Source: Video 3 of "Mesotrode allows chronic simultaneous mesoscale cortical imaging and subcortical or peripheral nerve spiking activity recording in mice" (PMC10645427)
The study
The authors combine chronically implanted fine-wire electrodes with wide-field imaging of the whole dorsal cortex in awake, head-fixed mice, to relate spiking of single neurons or a peripheral nerve to cortical activity.

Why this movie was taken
It is an example of facial motor nerve recording during whisking. Micro-wires sit on the buccal branch of the left facial nerve. The imaging mice express the calcium indicator GCaMP6s in cortical excitatory neurons. Left: false-coloured behaviour video. Middle: traces labelled Facial Nerve (electrical spikes), PTA (parietal association area), BCS1 (barrel cortex) and M1 (primary motor cortex); the last three are apparently calcium signals. The time axis runs from 191.73 to 192.54 s, and a vertical line appears to mark current time. Right: calcium map of both hemispheres, colour scale -0.03 (blue) to 0.03 (yellow), probably fractional fluorescence change. Small coloured dots probably mark the traced areas. Video and calcium frames are numbered separately. No spatial scale is given.

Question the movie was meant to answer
What does cortical activity look like around facial nerve spiking and whisking, and does it differ between areas?

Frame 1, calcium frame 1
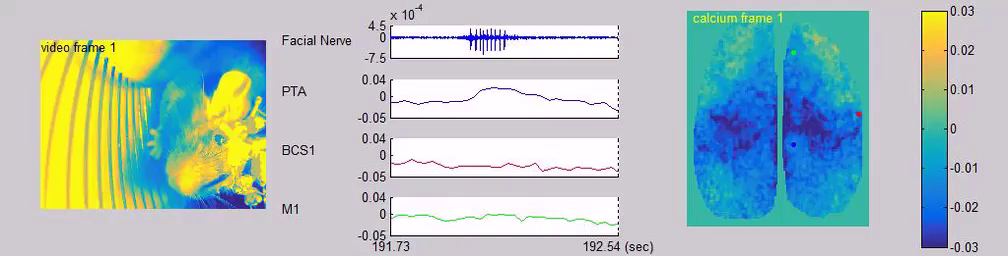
The system is the loop linking a mouse's cortex to its whisker muscles. Facial motor neurons in the brainstem send axons through the buccal branch to the whisker pad, where their spikes make the muscles contract. From other work, M1 influences these neurons largely through brainstem premotor circuits that generate whisking rhythm, while whisker sensation returns through the trigeminal nerve and thalamus to the opposite barrel cortex. Parietal association cortex combines sensory and movement-related signals. The experiment asks how these areas behave around motor output.

At this first calcium frame, excitatory activity looks low across most of the dorsal cortex. GCaMP6s fluorescence is below baseline in both hemispheres, lowest in a fairly symmetrical central band near −0.03 and closer to zero at the front-lateral and rear margins. This probably reflects shared low network drive, although blood absorption can also lower the signal. A still image cannot show whether the whiskers are moving.

The pre-drawn traces show one burst of large nerve spikes, roughly 192.01–192.14 s. PTA rises with it, while BCS1 and M1 change little. This sample opens the sweep at 191.73 s, about 0.28 s before the burst. GCaMP6s is too slow to establish which fires first.

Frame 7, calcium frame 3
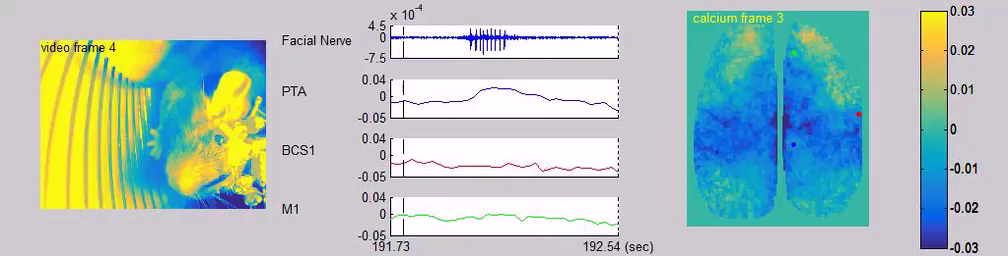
The GCaMP6s signal rises across much of the cortex while the facial nerve is still quiet, about 0.05 s into the sweep and some 0.24 s before the large spikes begin.

The gain is widespread. The frontal poles climb above baseline in both hemispheres, while posterior cortex, starting lower, gains about as much (0.006–0.007) and stays below baseline. The central band stays low but shrinks. Because GCaMP6s responds over tens to hundreds of milliseconds, this could reflect spiking that began slightly earlier, but blood leaving the tissue would brighten it too. The bilateral symmetry fits a shared source, such as arousal, callosally linked networks or blood, better than input from one whisker pad. Preparation for movement is possible, but one sequence cannot show that these patches lead to the burst. The M1 site lies beside the frontal patches and its trace barely changes, and the face shows no clear movement.

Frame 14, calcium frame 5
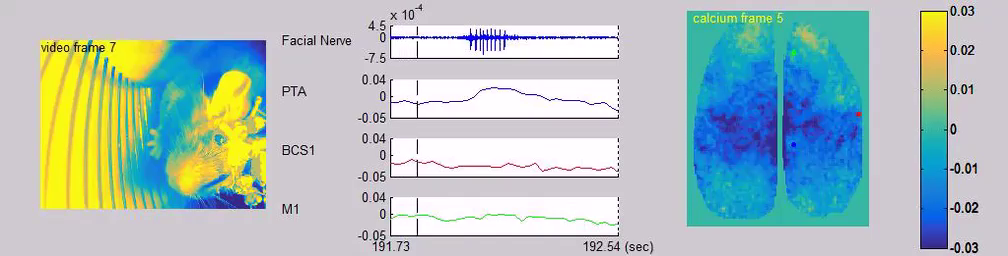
The facial nerve stays quiet, with the large spikes still about 0.19 s away, and the face shows no clear movement. The calcium signal briefly strengthens in the frontal patches, then falls across both hemispheres in a single calcium step of roughly 25 ms. The frontal patches shrink and the central band deepens, darkest beside the midline.

GCaMP6s releases calcium over hundreds of milliseconds, so such a fast, shared fall is unlikely to be neurons simply going quiet. Together with the low first frame, the rise and fall take about 0.1 s, close to a mouse heartbeat, so pulsing blood that absorbs light is a plausible contributor; noise could also contribute. In awake mice, cortical arterioles keep a strong heartbeat pulse while venules largely lose it (PMC9191662), so the large midline veins need not be its source. Preparation for movement is not well supported by a rise that reverses this fast. The three traced areas shift only slightly, giving a pre-burst baseline against which PTA's later rise stands out.

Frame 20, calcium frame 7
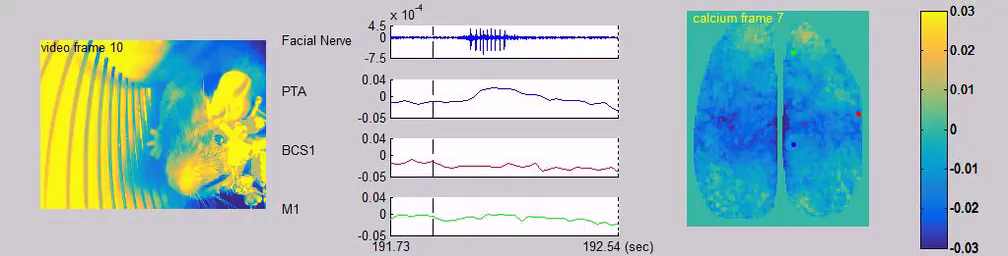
The facial nerve is still silent, about 0.13 s before the burst, while the calcium signal recovers across both hemispheres. The deep central band persists through one calcium frame and then largely lifts in the next, leaving its lowest values in a thin strip beside the midline. The posterior cortex climbs to around 0.005 below baseline, and the frontal poles remain slightly raised although the frontolateral cortex beside them does not recover.

A rise alone could be renewed spiking, because GCaMP6s brightens faster than it fades. But the cortex has now gone low, high, low, high in about 0.15 s, a cycle near 10 Hz. That strengthens the case for heartbeat-driven blood absorption, although two cycles cannot exclude fast shared neural activity or noise.

The PTA trace is nearly flat, as are the whisker and motor sites apart from small drifts, and the face shows no clear movement. PTA's larger rise therefore begins later, near the nerve burst, and is not simply a continuation of this recovery.

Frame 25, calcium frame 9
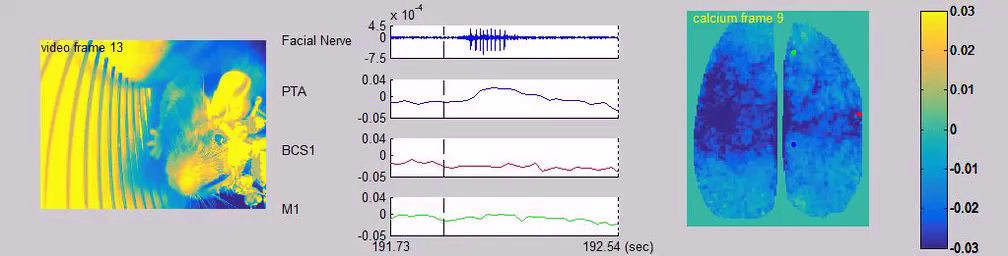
The cortical signal falls again, while the facial nerve stays silent about 0.1 s before its burst and the face shows no clear movement. The fall begins as scattered low patches, then within one calcium step spreads across the central and lateral cortex of the hemisphere opposite the traced sites. The traced hemisphere falls less, mainly beside the midline and in a band reaching toward the barrel cortex site. The frontal patches are gone.

This is the third low, again about 0.1 s after the last, which fits heartbeat-driven blood absorption. A pulse alone does not easily explain why this low is deeper and lopsided, so the earlier picture of a shared, symmetrical cycle is incomplete. Uneven vessels, a slower blood change or reduced excitatory firing in one hemisphere could add to it, although GCaMP6s fades too slowly for lost spiking to explain the whole drop.

BCS1 and M1 dip slightly while PTA holds steady, so the areas already differ a little before the nerve fires.

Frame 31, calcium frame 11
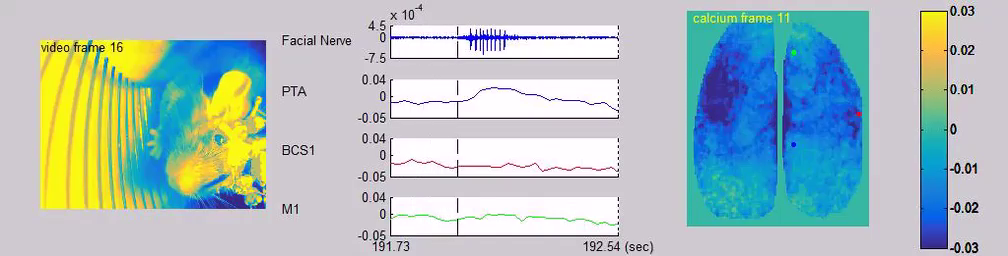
The cortex recovers unevenly while the facial nerve is at the very start of its activity: large spikes are still about 0.05 s away, but the low-amplitude part of the trace is just beginning to thicken, so small motor units may already be firing. In the hemisphere opposite the traced sites, the medial cortex lifts first as the low gathers laterally. That low then shrinks to a frontolateral patch, and the posterior cortex nears baseline. The traced hemisphere also recovers, apart from a strip beside the midline.

The timing continues the roughly 10 Hz cycle. Before it fades, the low reaching toward the barrel cortex narrows into thin, branching lines from the midline, resembling surface vessels. This means that band should not be read as reduced barrel cortex firing. The one-sided patch outlasts the shared recovery, so a slower local blood change or reduced excitatory activity may be added to the pulse.

PTA remains near its pre-burst level, BCS1 is nearly flat and M1 begins leaving its small dip. The whiskers still hold their resting angle, but the face stirs faintly for the first time, with slight change over the snout and in the long hair in front of the ear. There is still no strong cortical rise tied to the coming burst.

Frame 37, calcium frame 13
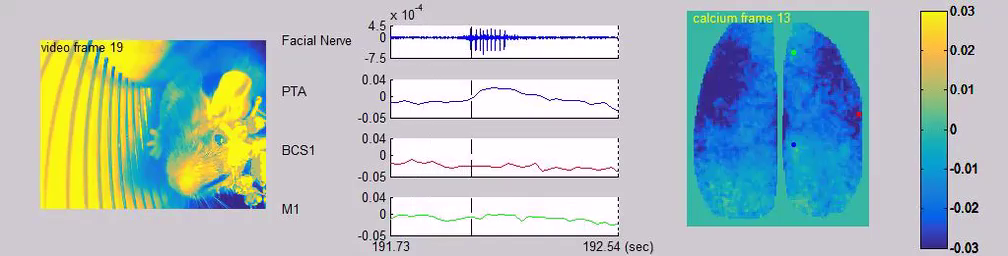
The whiskers are sweeping forward as the facial nerve starts its burst of large spikes. Over about 50 ms the long whiskers below the snout swing some 15° toward the nose in the camera's view, a protraction, and they were already moving about 30 ms before the first large spike. Muscle activity should lead whisker motion, by 25–29 ms at the peaks in rats (PMC5380723), so these large spikes probably did not launch the swing. The smaller units that thicken the nerve trace from about 191.97 s, or axons in another branch, are better candidates. Video and nerve clocks may be off by a video step of about 16 ms.

PTA turns upward at almost the same moment, and a small patch of cortex just behind and lateral to its site brightens slightly. Because the whiskers have just begun to move, early sensory feedback is possible, as are movement-related input and shared arousal. With calcium steps of about 25 ms joined by lines, the order is not secure.

BCS1 stays flat and M1 has only recovered from its small dip. Frontolateral cortex instead falls, first deepening opposite the traced sites and then on the traced side too, so that low is becoming bilateral. A fourth pulse low is due about now, but medial and posterior cortex hardly share this drop. Blood entering through lateral arteries is one possible cause, and reduced frontolateral firing another.

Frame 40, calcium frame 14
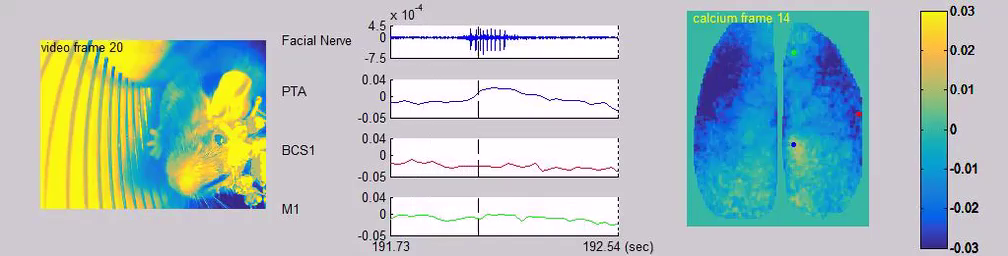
Parietal cortex on both sides becomes active as the facial nerve fires its first large spikes and the whiskers reach full protraction, about 16° forward of rest. Within one calcium step, the faint spot behind and lateral to the PTA site grows into a distinct focus above baseline that now includes the site, and the PTA trace climbs steeply. The mirror-image cortex gains almost as much, about 0.01, but from a lower starting level, so it does not yet stand out above baseline. A rise this strong fits new excitatory firing better than a blood pulse, and activity-driven blood flow usually takes longer to develop.

The weaker brightening across the posterior cortex of both hemispheres is harder to assign: recovery from a fourth pulse low, or broad arousal, could produce it. The frontolateral lows persist, though slightly reduced.

BCS1 remains flat and M1 barely changes although the whiskers are moving. A bilateral parietal rise without a barrel cortex rise fits a movement-related or arousal signal better than feedback from one whisker pad. In other mice, stimulating posteromedial cortex near PTA evokes protraction on both sides (PMC5798595), so a driving role is plausible, but this recording cannot show that PTA drives the nerve.

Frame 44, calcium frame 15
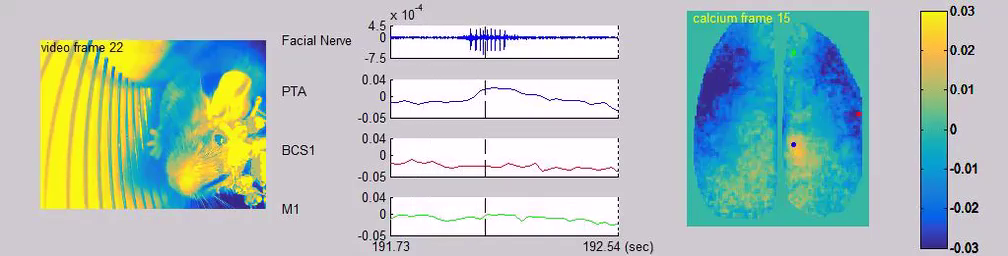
The whiskers swing back while the nerve is still in mid-burst, about 0.05 s after the first large spikes: they have lost more than half of their protraction, so the forward stroke lasted under 0.1 s. The large spikes keep coming about every 15 ms, mostly of similar size, so one or a few motor units are probably firing repetitively, and they continue through the return. They may belong to muscles that hold or retract the whiskers; the trace does not say which.

The parietal signal strengthens and broadens. The PTA focus reaches roughly 0.02 and spreads backward and laterally, while its trace nears its peak, as expected if calcium is accumulating from continued firing. The posterior and medial cortex brightens on both sides, extending forward beside the midline, and M1 edges up. PTA's focus is the brightest part of a largely bilateral gain, which suits a movement-related or arousal signal; recovery from another blood pulse could add a little.

Whisker feedback has now had time to arrive, yet BCS1 stays flat. The BCS1 site lies at the map's edge, GCaMP6s is slow, and upper-layer barrel cortex neurons may hardly change their firing during whisking in air (PMC10860602), so absent feedback is not proven. The frontolateral lows shrink slightly.

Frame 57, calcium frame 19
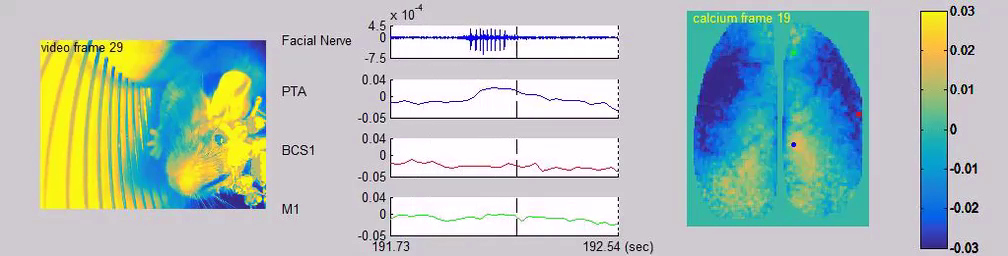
The whiskers have settled to within a few degrees of rest as the facial motor axons end their burst. The last large spikes came about 0.04 s ago and the small-amplitude activity is just dying out, so drive to the whisker pad has fallen. PTA calcium plateaued late in the burst and is just starting down. GCaMP6s fades over hundreds of milliseconds, so PTA firing may have dropped sooner, and its elevated signal need not mean that it outlasts the nerve.

The response is now plainly bilateral. While the PTA focus extends backward, posterior cortex in the opposite hemisphere brightens to around 0.01, farther back and more laterally, perhaps in visual areas. Shared arousal, a movement-related signal or callosal input could recruit both sides.

A brief dip, lift and dip rides on this, with the frontolateral lows shrinking and deepening in step, roughly as the suspected blood pulse would predict. BCS1 shows only a small bump, about 0.1 s after peak protraction and within its earlier fluctuations. It could be late whisker feedback, but it is too small to tell. M1 starts a slight dip.

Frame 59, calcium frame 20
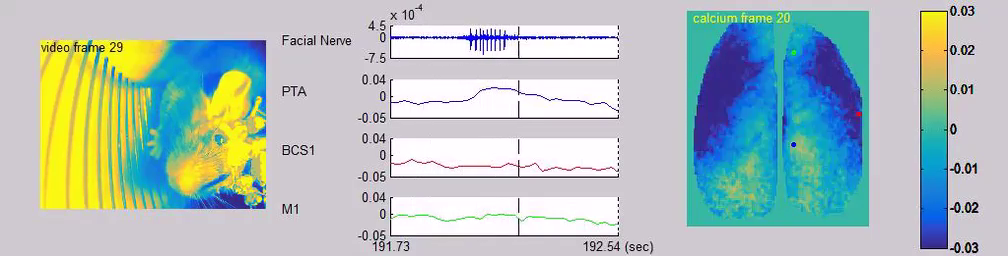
The facial nerve stays quiet after its burst, and the cortical signal falls across both hemispheres in one calcium step. The frontolateral lows spread backward and toward the midline, more extensively opposite the traced sites, while the frontal cortex around M1 also drops. M1's dip therefore probably belongs to this shared fall and should not be read as local motor cortex silencing.

GCaMP6s fades too slowly for lost spiking to explain such a broad drop. Its speed and breadth fit another blood-absorption pulse, while the wider lateral lows could include a slower blood change or reduced firing.

The PTA focus weakens from nearly 0.02 to around 0.01, yet cortex behind and lateral to its site stays above its surroundings, as does posterior cortex on the opposite side. The parietal response is probably fading beneath the shared fall, so the map exaggerates its speed. The face video has not advanced, so this step adds nothing about the whiskers.

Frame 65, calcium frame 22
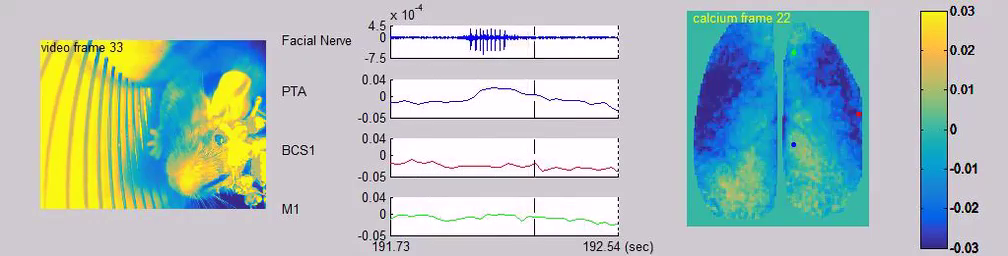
The cortex recovers from the shared fall while the facial nerve stays quiet, about 0.11 s after its last large spikes. Over two calcium steps, the frontolateral lows retreat from the midline and break up, especially on the traced side, and medial frontal cortex lifts along with the M1 trace. Because this partly reverses the drop within about 0.05 s, it fits the suspected 10 Hz blood pulse and supports reading M1's dip as shared. The low that remains opposite the traced sites could hold a slower blood change or reduced firing.

The PTA trace does not rebound with M1 but slips slightly lower, as expected if its calcium is decaying beneath the shared lift. Cortex behind and lateral to its site still holds patches near 0.01, as does posterior cortex opposite, so the posterior response outlasts the burst in calcium, though not necessarily in spiking.

The whiskers stay within about 3° of rest, with no second stroke. BCS1 makes a small bump, possibly late feedback from the earlier sweep, but lateral cortex is recovering generally.

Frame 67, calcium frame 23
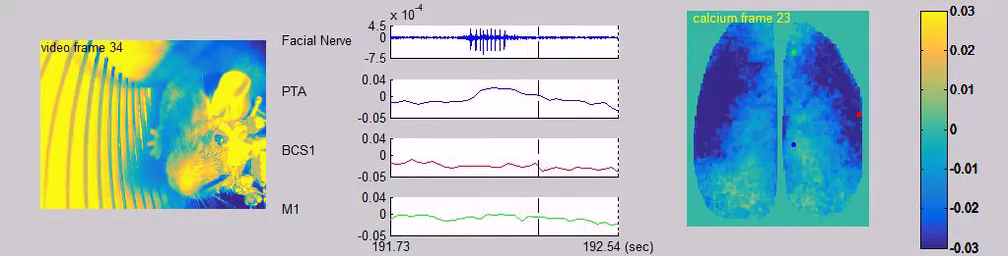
The cortical signal falls again across both hemispheres in one calcium step, while the facial nerve stays quiet about 0.12 s after its last large spikes. The frontolateral lows deepen to around −0.03, merge and spread backward, reaching the barrel cortex site. This drop is too quick for GCaMP6s decay alone and comes roughly 0.07 s after the last shared fall, slightly early for a regular 10 Hz blood pulse. A slower rise in blood absorption or reduced lateral firing may be adding to it.

BCS1 loses its small bump as lateral cortex darkens, so my suggestion of late whisker feedback is now weaker: a calcium response should fade more slowly. M1 barely changes, so this fall is not uniform.

The PTA region slips to near baseline but remains above its surroundings behind and lateral to its site, as does posterior cortex opposite. Their calcium responses are probably still decaying, with the shared drop making the loss look abrupt. The face shows no clear movement.

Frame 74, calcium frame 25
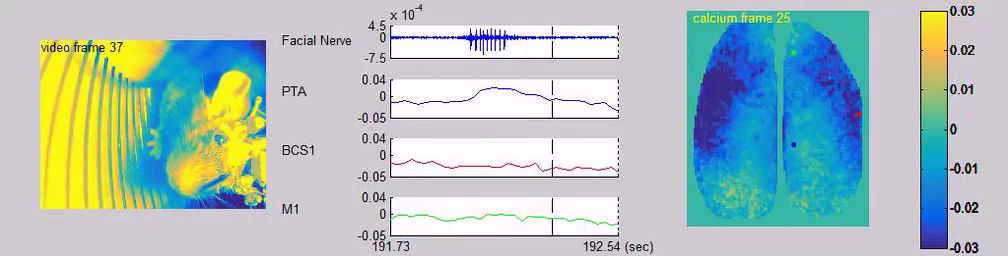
The frontolateral cortex recovers over two calcium steps while the facial nerve stays quiet, now about 0.17 s after its last large spikes. Its lows first break up on both sides, then retreat laterally, leaving a denser core opposite the traced sites. This reversal again fits pulsing blood absorption: the lows so far have come 70–95 ms apart, as even as calcium steps of 24 ms could show for a steady pulse near 11 Hz. The persistent core could hold a slower blood change or reduced firing.

PTA has lost most of its trace response and sits near its pre-burst level, although cortex behind and lateral to its site remains slightly brighter than its surroundings, as does posterior cortex opposite. Calcium decay alone should not carry PTA this far: dropping to baseline in under 0.2 s is fast for GCaMP6s, so increasing blood absorption probably hides some remaining calcium.

BCS1 regains only a little of its drop and M1 barely changes. The whiskers rest, and no clear barrel cortex response to their earlier sweep has appeared.

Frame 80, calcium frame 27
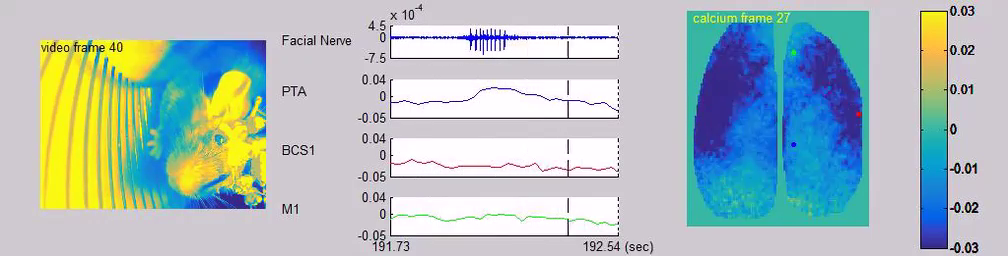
The cortex sinks into a deeper, broader low while the facial nerve stays quiet, now about 0.23 s after its last large spikes. Over two successive calcium steps, the frontolateral lows merge and spread toward the midline and backward, solidly opposite the traced sites and filling the cortex between M1 and barrel cortex on the traced side. Each recent recovery has been partial, so a slower decline now underlies the quick pulse-like fluctuations.

Building blood volume could cause it. Blood flow called up by PTA firing is a poor fit, because the lows began before the burst ended and are not centred on PTA. Vascular change linked to arousal or to the whisker movement, or reduced lateral firing, remains possible.

The posterior response has nearly gone: cortex behind PTA and its opposite counterpart fall below baseline. This probably combines calcium decay with the shared loss. M1 slips slightly, BCS1 stays almost flat, and the face shows no clear movement.

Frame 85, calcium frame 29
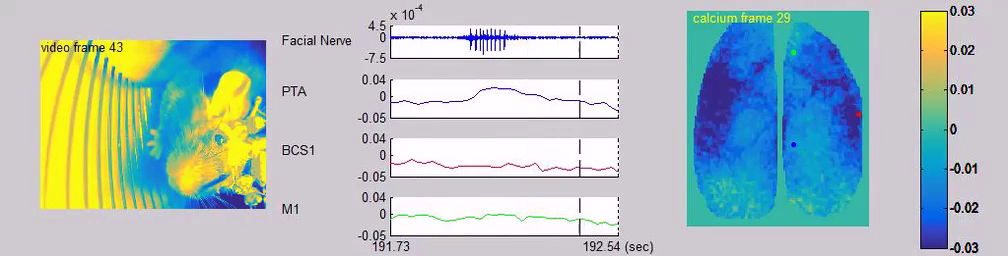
The frontolateral cortex recovers on both sides while the facial nerve stays quiet, now about 0.27 s after its last large spikes. Over two calcium steps, the low on the traced side breaks into thin fragments, leaving a narrow, branching band in front of the barrel cortex site that probably follows surface vessels. Opposite, the low retreats to a dense lateral core, while cortex nearer the midline lifts.

This rebound comes about 0.1 s after the last one, as the low before it did, which fits a blood pulse as the fast component. The slower decline continues beneath it: both hemispheres regain only a little and stay below the previous rebound. A slower vascular change or reduced firing could cause that, most of all in the core opposite.

PTA stays flat near its pre-burst level despite this lift, so its cortex shows no renewed response, and BCS1 and M1 barely change. The whiskers remain at rest and the nerve is quiet, so nothing here suggests a second movement.

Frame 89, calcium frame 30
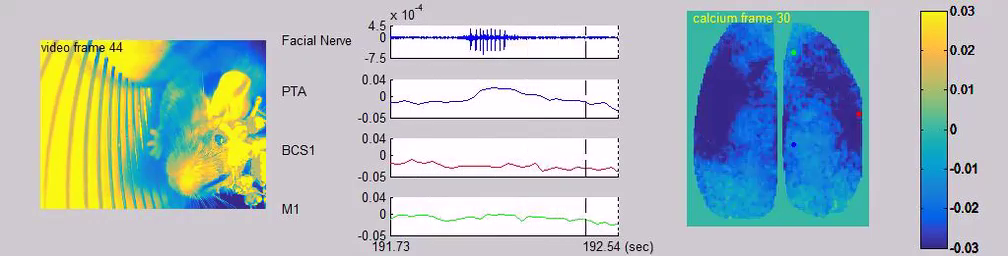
A shared fall in signal crosses the cortex in one calcium step of about 24 ms, while the facial nerve stays quiet about 0.29 s after its last large spikes. The low opposite the traced sites becomes solid and spreads toward the midline. On the traced side the branching band joins the low around the barrel cortex site, and thin lines beside the midline darken again. GCaMP6s cannot fade this fast, so pulsing blood absorption remains the likeliest fast component.

Recent lows came at calcium frames 20, 23 and 27, and this fall begins the next at 30, roughly every 80–90 ms or 11–12 Hz, within an awake mouse's heart rate.

This low is broader than the last, so slower vascular change or reduced firing may add to it. Posterior cortex also falls to about −0.01, leaving no clear remnant of the PTA response. BCS1 stays flat and the face shows no clear movement.

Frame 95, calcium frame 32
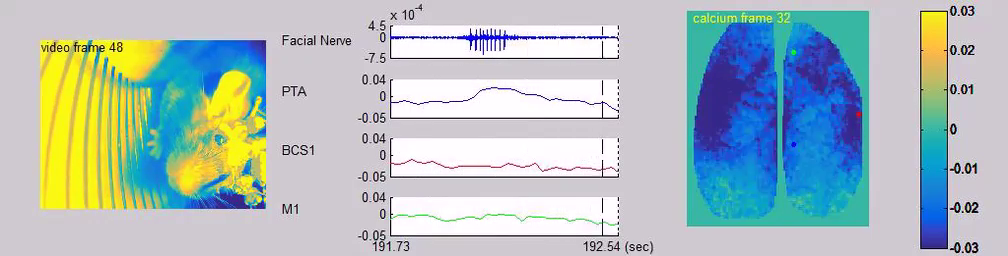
The cortical signal first falls further and then partly recovers, while the facial nerve stays quiet, now about 0.35 s after its last large spikes. In the first calcium step, the frontolateral lows thicken on both sides and reach toward the midline. In the next, they break up near the midline and around the barrel cortex site, and posterior cortex lifts to a little less than 0.01 below baseline. The trough therefore came at calcium frame 31, about 95 ms after the one at 27, which still fits a heartbeat-driven blood pulse near 11 Hz.

PTA rises only slightly with this posterior lift. Without new nerve spikes, whisker movement or a distinct focus at its site, this is probably the shared rebound, not a second response.

The low opposite the traced sites again keeps its lateral core, and a frontolateral remnant persists on the traced side, so slower vascular change or reduced firing remains possible. M1 sits slightly lower and BCS1 stays nearly flat.

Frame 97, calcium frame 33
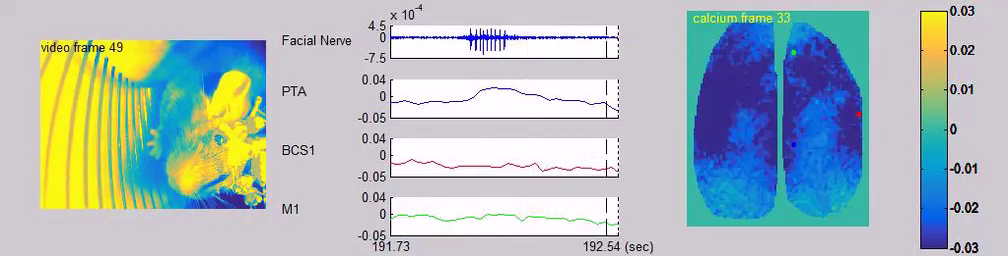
The cortex loses signal across both hemispheres in one calcium step, in the broadest low so far, while the facial nerve stays quiet about 0.36 s after its last large spikes. The frontolateral lows merge toward the midline and take in cortex around M1. Low strips on both sides of the midline widen and run backward past PTA, leaving only islands of medial cortex and the posterior cortex higher.

GCaMP6s cannot fade this fast, so blood absorption is again likely, especially beside the large midline vessels. This fall begins only about 50 ms after the last trough, early for an 11 Hz pulse, although the pre-drawn PTA trace keeps dropping, so its own trough may come later. The depth again suggests slower vascular change or reduced firing underneath.

PTA drops below its pre-burst level as the midline strip reaches its site, so this loss probably is not PTA-specific silencing. BCS1 barely changes, and the face shows no clear movement.

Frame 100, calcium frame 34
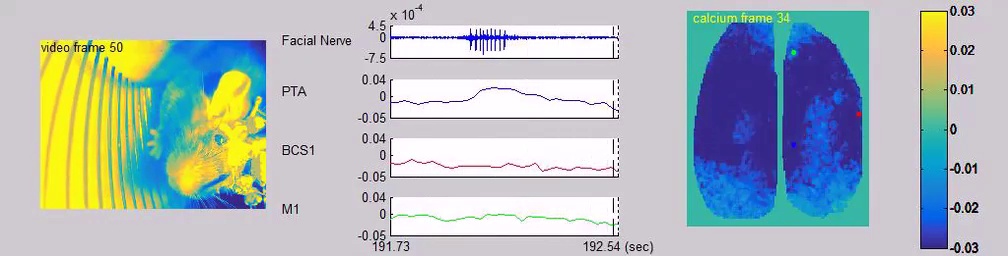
The cortex keeps losing signal over one calcium step of about 24 ms, reaching the broadest low so far, while the facial nerve stays quiet about 0.38 s after its last large spikes. The midline strips widen and join the frontolateral lows, leaving most frontal and central cortex at or below −0.03, where the scale saturates. The posterior cortex and an island between PTA and barrel cortex stay higher, with a smaller matching island opposite.

This continued fall puts the trough at least 70 ms after the last, so the timing I called early could fit an 11 Hz blood pulse. The unusual depth still suggests a slower rise in blood absorption, or reduced firing. The islands may lie between large vessels, or retain more activity.

PTA falls further as the low covers its site, so this is probably not PTA-specific silencing. M1 and BCS1 change little, and the face shows no clear movement.

